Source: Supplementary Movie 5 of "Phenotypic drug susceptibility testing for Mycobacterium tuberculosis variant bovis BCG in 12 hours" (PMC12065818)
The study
The authors load slow-growing Mycobacterium bovis BCG, or fast-growing M. smegmatis, into microchambers on a microfluidic chip, supply medium with or without an antibiotic, and follow growth by time-lapse phase-contrast microscopy and automated segmentation.

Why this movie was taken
It belongs to the tests on mixed populations. M. bovis BCG Russia wild type (streptomycin-susceptible) was mixed 99:1 by volume with a streptomycin-resistant strain (RpsL K43R). Drug-free medium flowed for the first 3 h, then medium with 1 mg/L streptomycin. One chamber is shown, in a single grey-scale phase-contrast panel; there is no fluorescent marker, so nothing in the image labels the strain. Chambers are 50 × 60 × 1 µm, with constrictions down to 300 nm at the end to hold cells in while medium flows. The white arrow was added by the authors to point out particular cells. Images every 10 min at 37 °C; printed clock 00:00 to 48:00 (read as h:min). Scale bar 5 µm.

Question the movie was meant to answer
How do the cells at different places in this chamber grow before and after streptomycin is added, and do they all behave alike?

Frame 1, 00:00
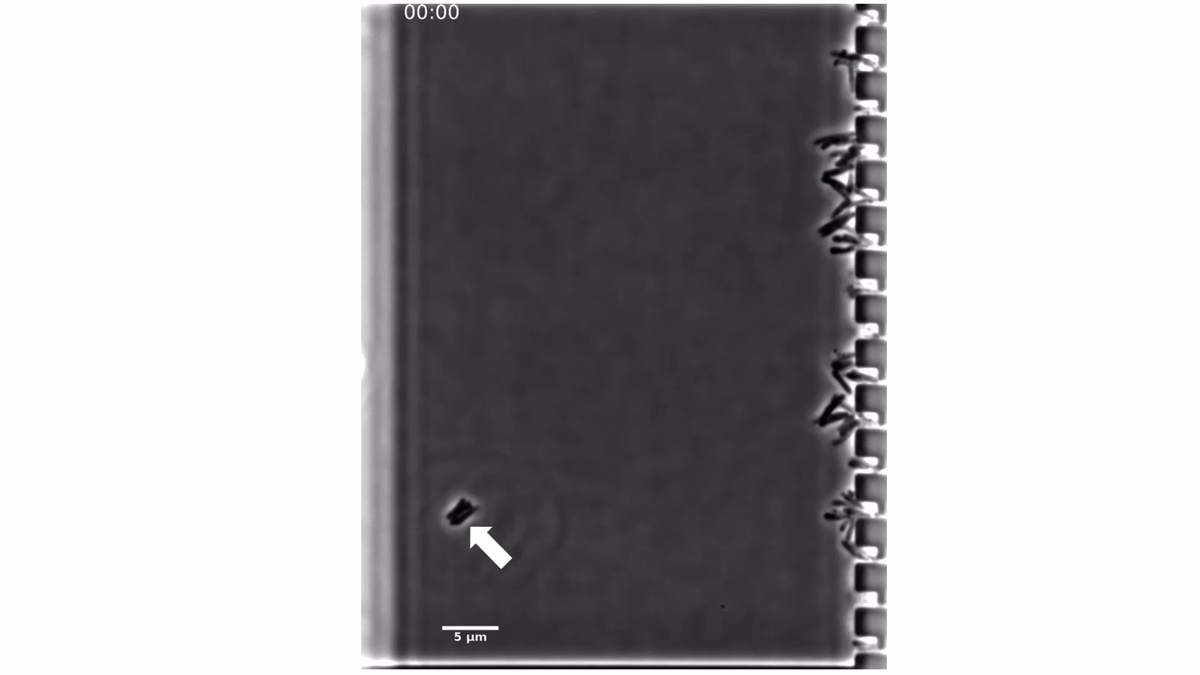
These are *M. bovis* BCG rods, slow growers that in other work take roughly a day to double (about 23 h in PMC11853077). They elongate by adding wall at their poles and, because of their waxy mycolic-acid envelope, tend to stay stuck together after division. Each cell's growth depends on its ribosomes, which streptomycin attacks: it binds the 30S subunit near protein S12 (encoded by *rpsL*), causing misreading and impaired translation. The K43R change in S12 keeps ribosomes working despite the drug, so resistant cells should continue growing after streptomycin arrives at 3 h, while wild-type cells should slow and stop, perhaps with a delay as faulty proteins accumulate.

At time zero the cells are drug-free and sparse. Most sit in small, loosely tangled groups against the constrictions, where flow probably carried them during loading and where the gaps hold them back while medium passes. One compact packet, about 2.5 µm long and ending in three tips on one side, so probably at least three short rods lying side by side, rests alone near the opposite side of the chamber, marked by the arrow. Its parallel packing suggests sister cells or a clump loaded intact. All the rods are dark and phase-dense, consistent with intact cells, but one frame cannot show growth, and nothing yet distinguishes resistant from susceptible. At 99:1, resistant cells should be rare.

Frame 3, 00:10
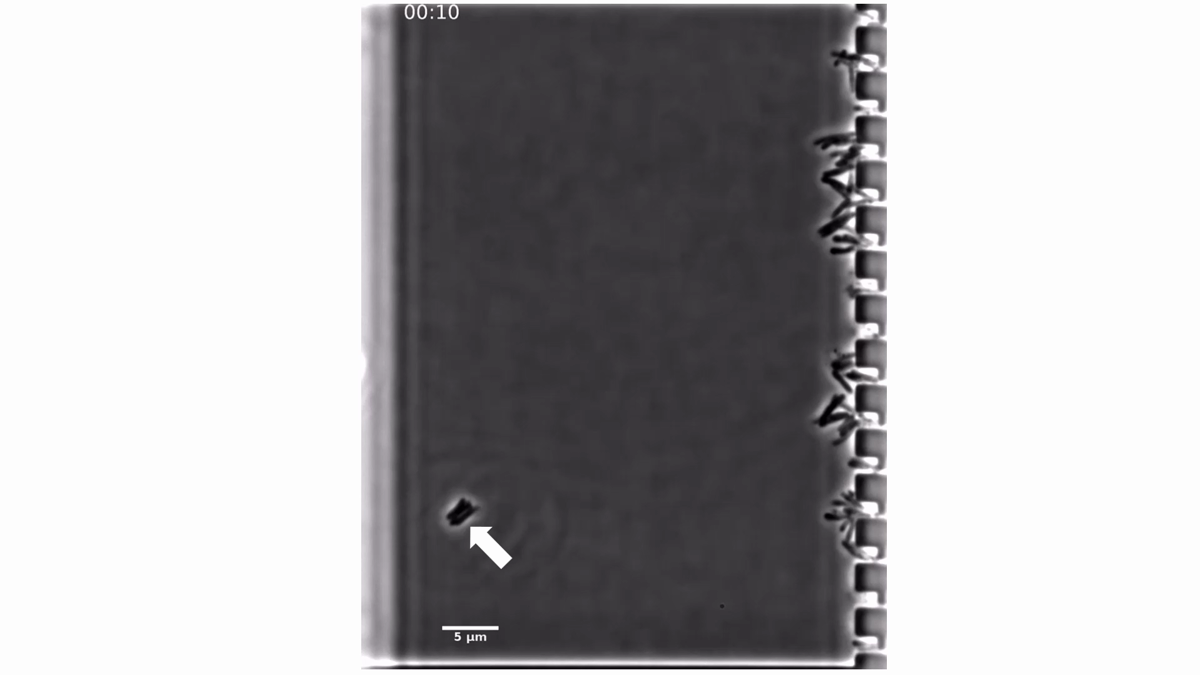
The bacilli do not visibly change in these ten drug-free minutes, as expected for an organism this slow: with a doubling time of about a day, a 3 µm rod would add only around 0.5% of its length, roughly 15 nm, far below what phase contrast can resolve. The cells are probably making protein and adding wall at their poles, but stillness here cannot separate growing cells from dormant ones, or resistant from susceptible.

The positions are informative, though. The arrowed packet keeps its place and orientation in the open chamber, although nothing behind it blocks its path, so it is probably held by adhesion of its waxy envelope to the surface or by the shallow 1 µm ceiling. The groups at the constrictions also keep their arrangement, so later enlargement of either population can be read as growth rather than new arrivals, provided they stay put.

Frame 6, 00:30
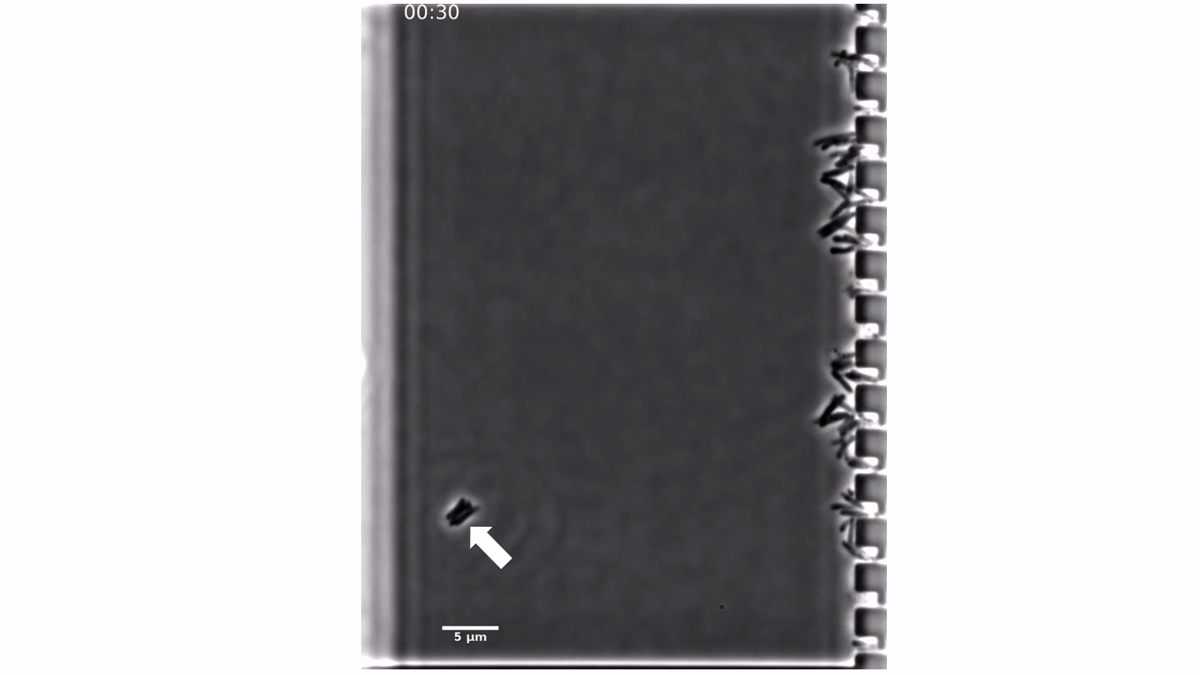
Some bacilli at the constrictions are passively rearranged rather than growing. Between 00:10 and 00:20 the lowest cluster loses the rod or small clump that projected furthest into the chamber, while one or more short rods appear below the V-shaped pair in the cluster just above. The new arrangement then holds to 00:30. A gain of whole rods in ten minutes is far too fast for BCG division, and mycobacteria have no flagella, so flow probably dislodged loosely attached cells and pressed them back against the barrier. The matching loss and gain suggest a transfer between neighbouring clusters, but no cell is caught in transit, so a separate loss and a new arrival remain possible.

This weakens my earlier assumption that the constriction clusters stay put: a sudden enlargement there need not be growth. The arrowed packet shows no detectable change in position or size, so it remains the cleaner baseline before streptomycin.

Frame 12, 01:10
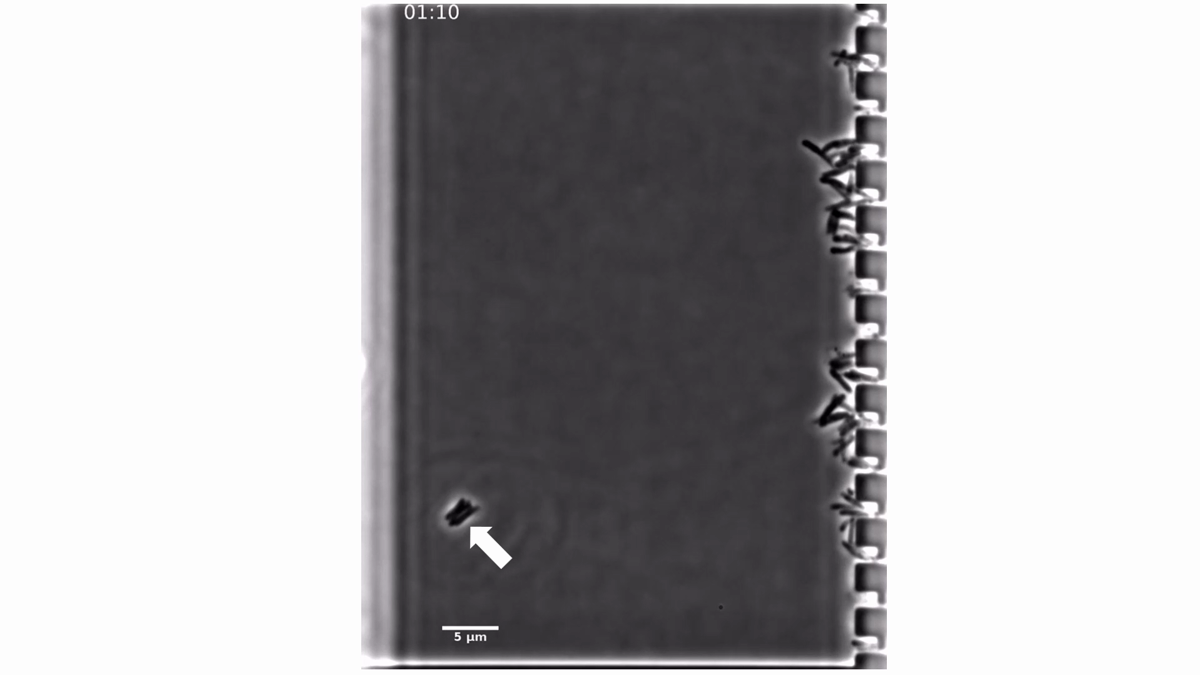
The bacilli in the uppermost large cluster keep being rearranged as rigid rods, in steps rather than by gradual elongation. Between 00:30 and 00:40 the thick oblique rod or pair below the V-shaped cells swings or slips to lie nearly parallel to the barrier, then stays there. Between 01:00 and 01:10 a dark rod about 3 µm long appears at the top of this cluster, projecting into the open chamber. It may be one of the cells already there pivoting about an attached end, or a new cell caught on arrival; the crowding prevents a reliable count.

Growth cannot explain either jump: a cell doubling in about a day would lengthen only about 2% over these 40 minutes. Probably flow shifts cells that are loosely held by their waxy surfaces. The other clusters and the arrowed packet do not visibly change. The packet's stillness fits firm attachment, but says nothing yet about growth or resistance, since streptomycin has not been added.

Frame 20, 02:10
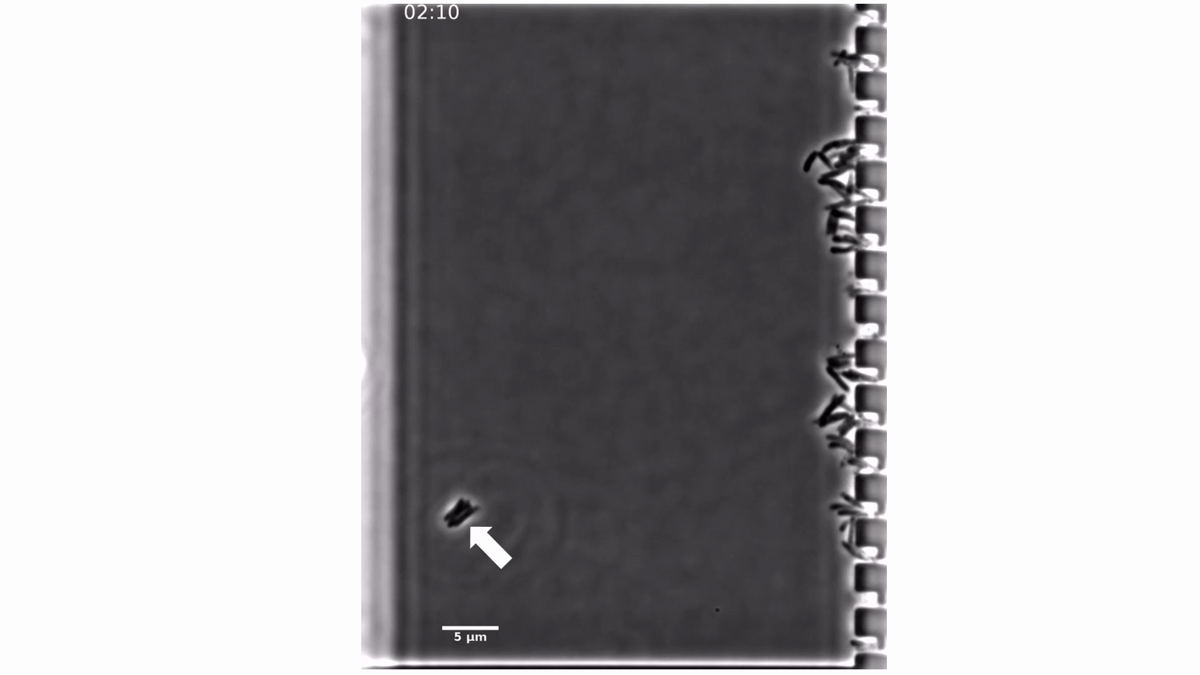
The projecting rod in the uppermost large cluster folds abruptly between 01:10 and 01:20. Its inner part keeps roughly the same slant while its outer part swings down toward the barrier, leaving an inverted V that holds to 02:10. Bending at one point suggests that the 3 µm "rod" I described at 01:10 was two shorter cells joined end to end. In *M. smegmatis*, daughters snap into a hinged V within milliseconds when the wall at a completed septum breaks (PMC4999543), so this may be the last step of a division begun before loading. However, flow could equally have folded two loosely attached cells, and ten-minute sampling misses the motion itself.

Between 01:50 and 02:10, the small rods below the lower V-shaped pair also shift, too suddenly for growth. The arrowed packet stays in place and has lengthened by some 5–10% since 00:10, without a jump. That is compatible with drug-free growth, but it is only about 0.2 µm, so slight sliding of the rods could also explain it. Resistance is still unread.

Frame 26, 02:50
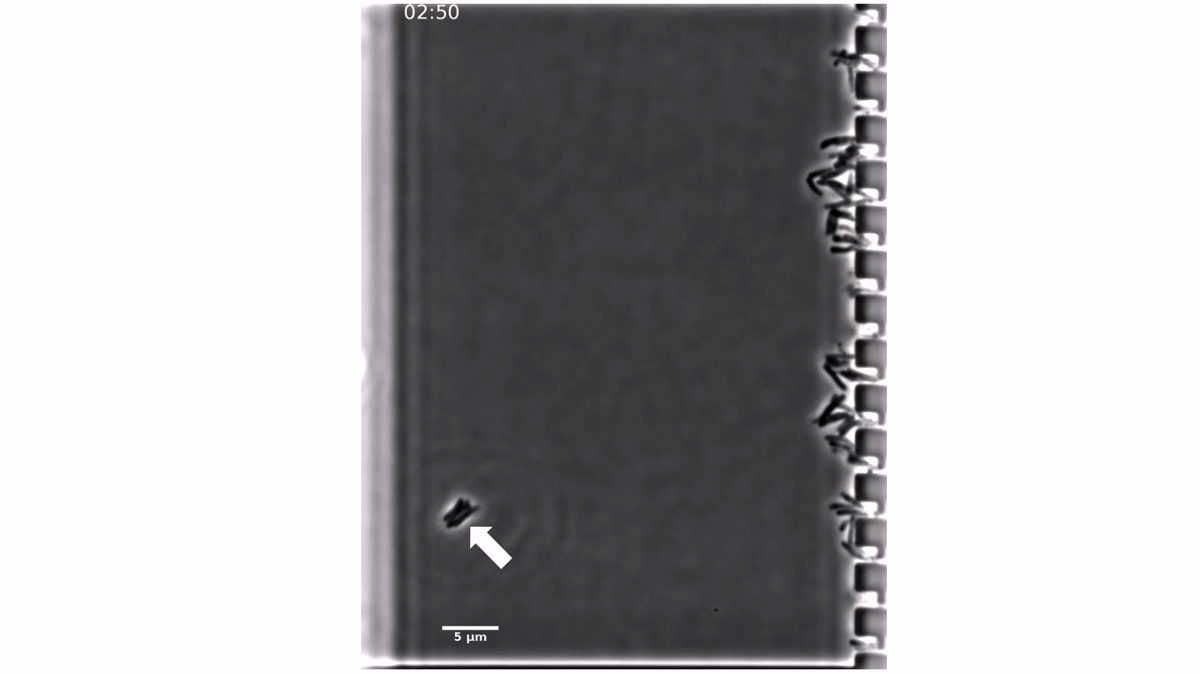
Cells in both places are probably already elongating before the drug arrives. The arrowed packet has lengthened by about 10% since 00:10, from roughly 2.4 to 2.7 µm, and a slanting rod just above the lower V-shaped pair at the constrictions also gains about 10%, from roughly 2.8 to 3.1 µm. Both gains are small and gradual, and each fits a doubling time of about a day or a little less, although they are near the optical limit and sliding of overlapped rods could contribute. On this evidence the constriction cells are not all dormant, and the two places do not yet differ.

The folded pair in the uppermost large cluster is still being moved by outside forces, but it seems to move as a unit. Between 02:10 and 02:20 it drops from above the V-shaped cells and lodges against their outward tip, its curved outer cell now bent back toward the barrier, and it stays there to 02:50. If this is the same pair, its joint survived the move, which mildly favours sister cells still linked by wall over two cells that merely touched, though sticky envelopes could also hold. Between 02:20 and 02:30 the small rods below the lower V-shaped pair again collapse into a tighter wedge, probably under flow.

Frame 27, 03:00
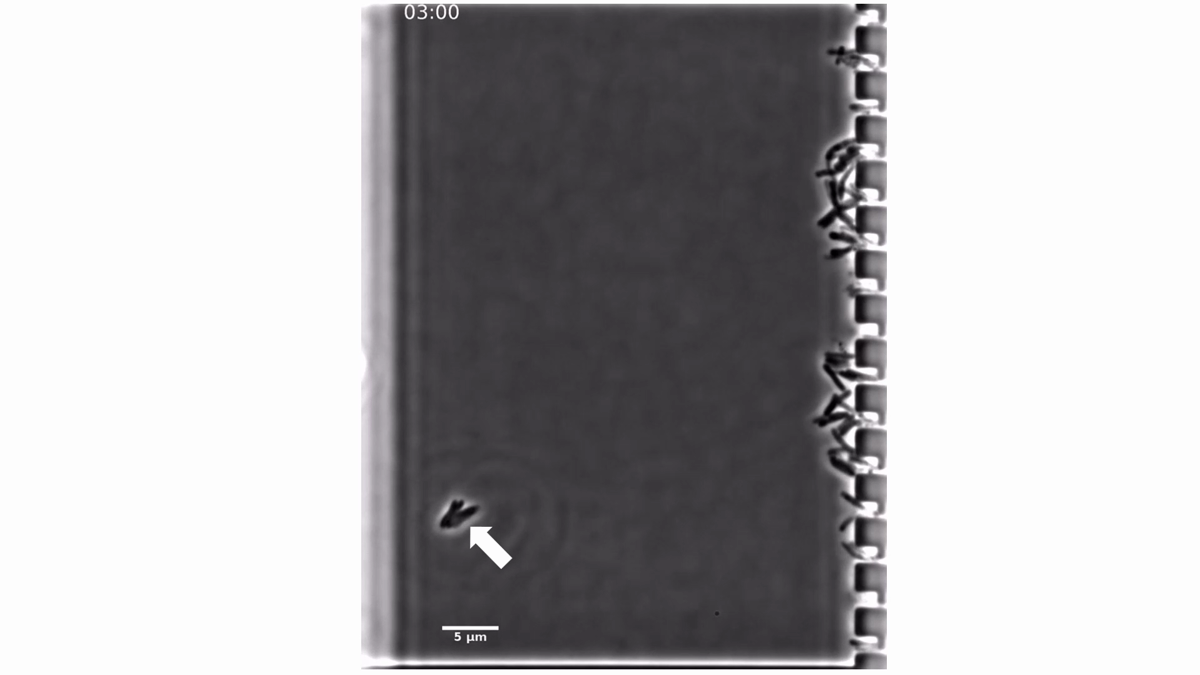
The bacilli are jolted in several parts of the chamber at once, just as the medium is due to switch, so a pulse in flow or pressure is the likeliest cause. In the uppermost large cluster, the folded pair is no longer at the outward tip and the rods below lie crossed. The lowest cluster loses much of its fan of short rods, while thicker, curved rods appear in the group just above, again suggesting transfer between neighbours, though no cell is seen in transit.

The arrowed packet changes abruptly for the first time: its parallel rods splay into a V, still touching at one end, so its span jumps from about 2.7 to 3.6 µm. One arm ends in two tips, so at least three rods are present. This could be sister cells hinged at an old septum, or simply sticky envelopes. It corrects my reading of firm attachment: the packet keeps its place, but its cells can pivot.

None of this reads as growth or drug action. Streptomycin must still enter the cells and disrupt translation, so an immediate mechanical effect is unlikely. The splayed rods now give a new baseline.

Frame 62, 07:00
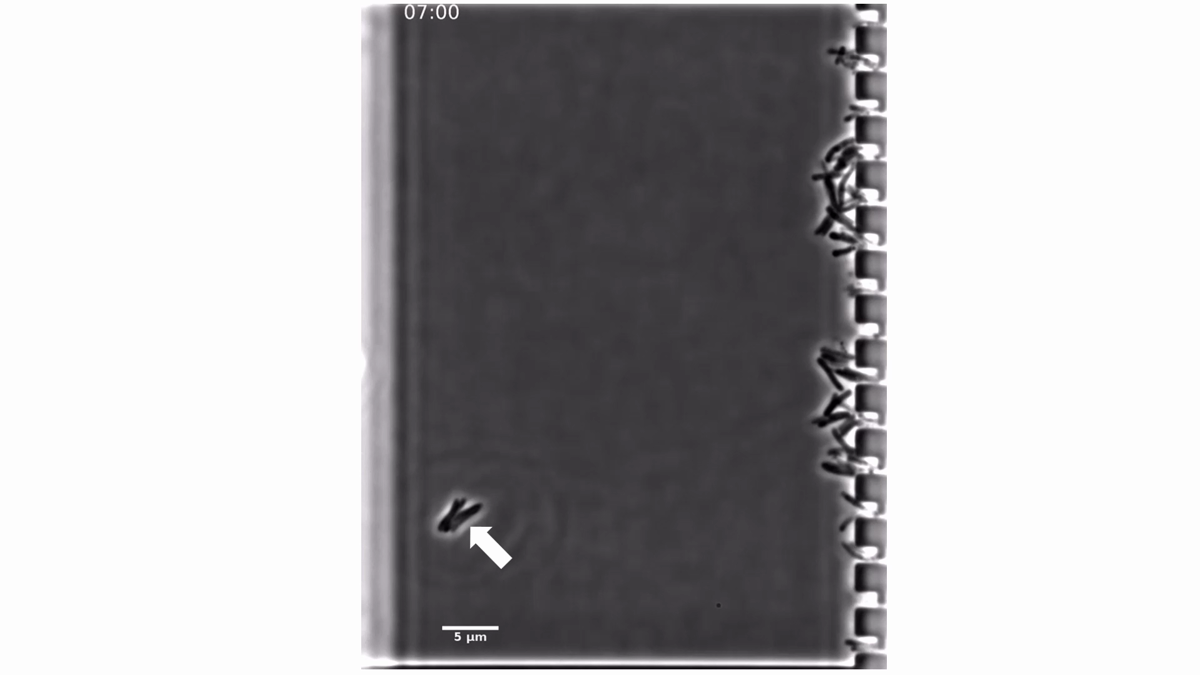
The bacilli keep growing in both places during the first four hours of streptomycin. The arrowed packet lengthens slowly from its splayed baseline, with no sudden step, from about 3.6 to 4.3 µm while the joint of the V stays put. A gain near 18% in four hours implies a doubling time somewhat under a day, although the edges are too blurred for an exact rate. The cells are therefore probably still making protein and adding wall at their poles.

At the constrictions, crossing and pivoting confuse most rods, but the slanting rod above the lower V-shaped pair is clear enough to follow, and it gains about 12%, from 3.1 to 3.5 µm, close to its pace before the drug. The crossed rods of the uppermost large cluster resettle by 03:40, and the curved rods above the lowest cluster swing outward around 05:00; both shifts look mechanical.

Growth this soon after the switch does not reveal resistance. Susceptible cells may continue for hours while streptomycin enters and faulty proteins accumulate, and here cells in both places still elongate at roughly similar rates.

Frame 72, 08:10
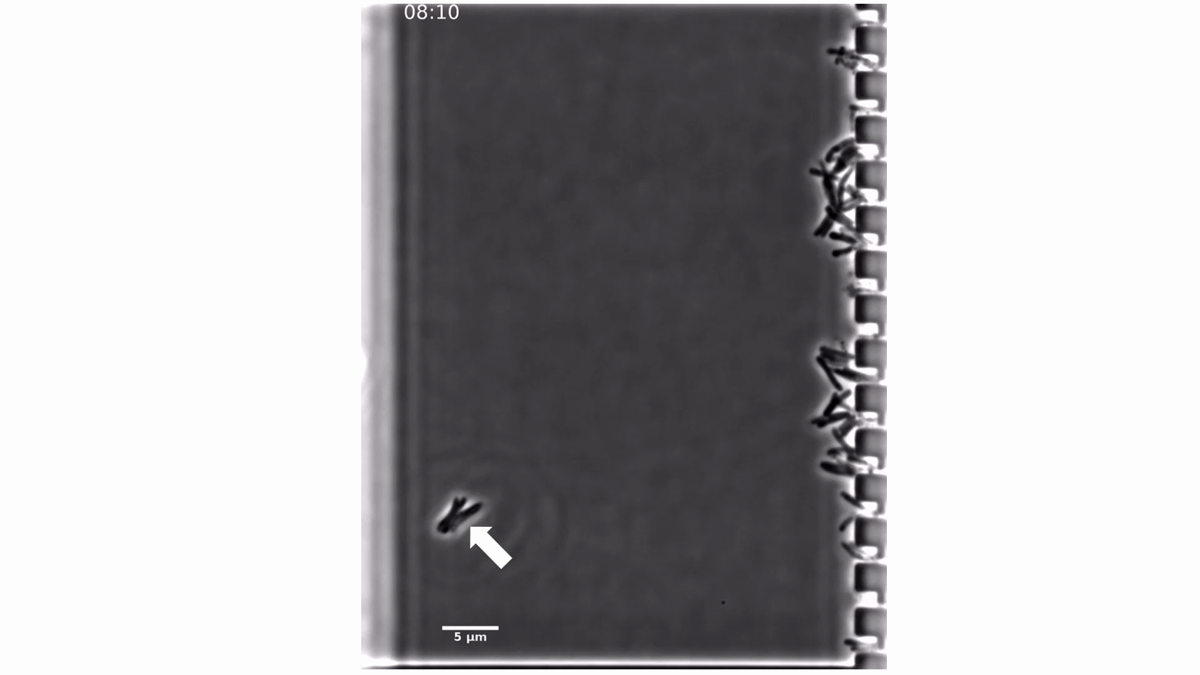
The arrowed bacilli show little measurable elongation over these 70 minutes, so this interval cannot reveal whether streptomycin is slowing them. Their span rises about 3%, what doubling in about a day predicts, but roughly 0.1 µm is close to what the blurred edges resolve. The joint of the V stays in place and both arms remain dark and phase-dense, so the cells have neither detached nor visibly lysed.

The shorter arm's free end keeps the two tips it has shown since the packet splayed, now slightly further apart. A third, overlapping rod therefore still fits better than a new division, which is not established.

At the constrictions, an outward-pointing rod in the uppermost large cluster tilts slightly, probably under flow, while most rods keep their arrangement. The slanting rod above the lower V-shaped pair gains about 2%, again within error. About five hours after the switch, no difference between the arrowed cells and the clusters is yet readable in so short a window. Wild-type cells may already be accumulating faulty proteins, but their outlines do not show it.

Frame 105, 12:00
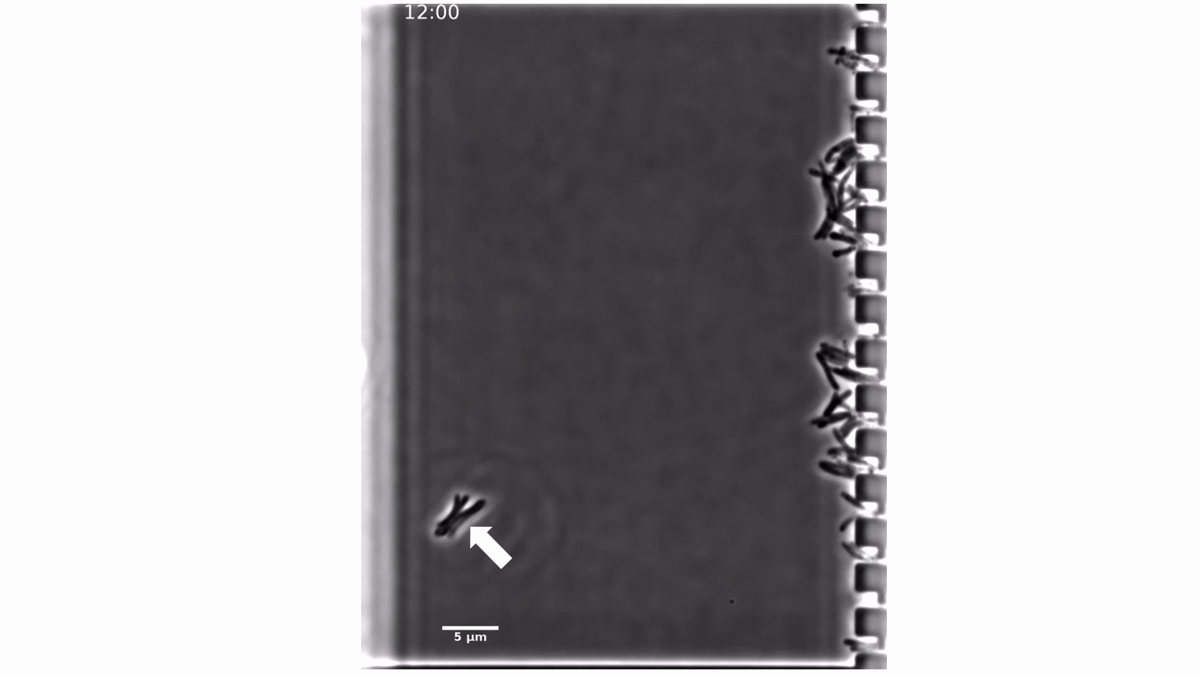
The arrowed bacilli are still elongating about nine hours after the switch to streptomycin, so their ribosomes probably still support wall synthesis. From 08:10 to 12:00 the packet lengthens gradually, from about 4.4 to 5.3 µm, without a jump. That gain near 20% is if anything faster than doubling in a day, though sliding or spreading of the overlapped rods could inflate it. Both the free arms and the joined end reach further out, as expected if rods add wall at their poles. The joined end also becomes notched by 12:00, resolving at least two tips, so the rods probably overlap side by side rather than share a single end-to-end hinge.

The constriction cells are now slowing. The slanting rod above the lower V-shaped pair gains only about 4%, from 3.6 to 3.7 µm, less than half the pace of its first four hours in drug, and the clusters as a whole expand only slightly. Cells that grew at about the packet's rate earlier and then fall behind fit susceptible ribosomes failing gradually, while the packet's undiminished pace hints that it is resistant. Delayed inhibition of the packet itself remains possible, so continued growth over the coming hours is the stronger test.

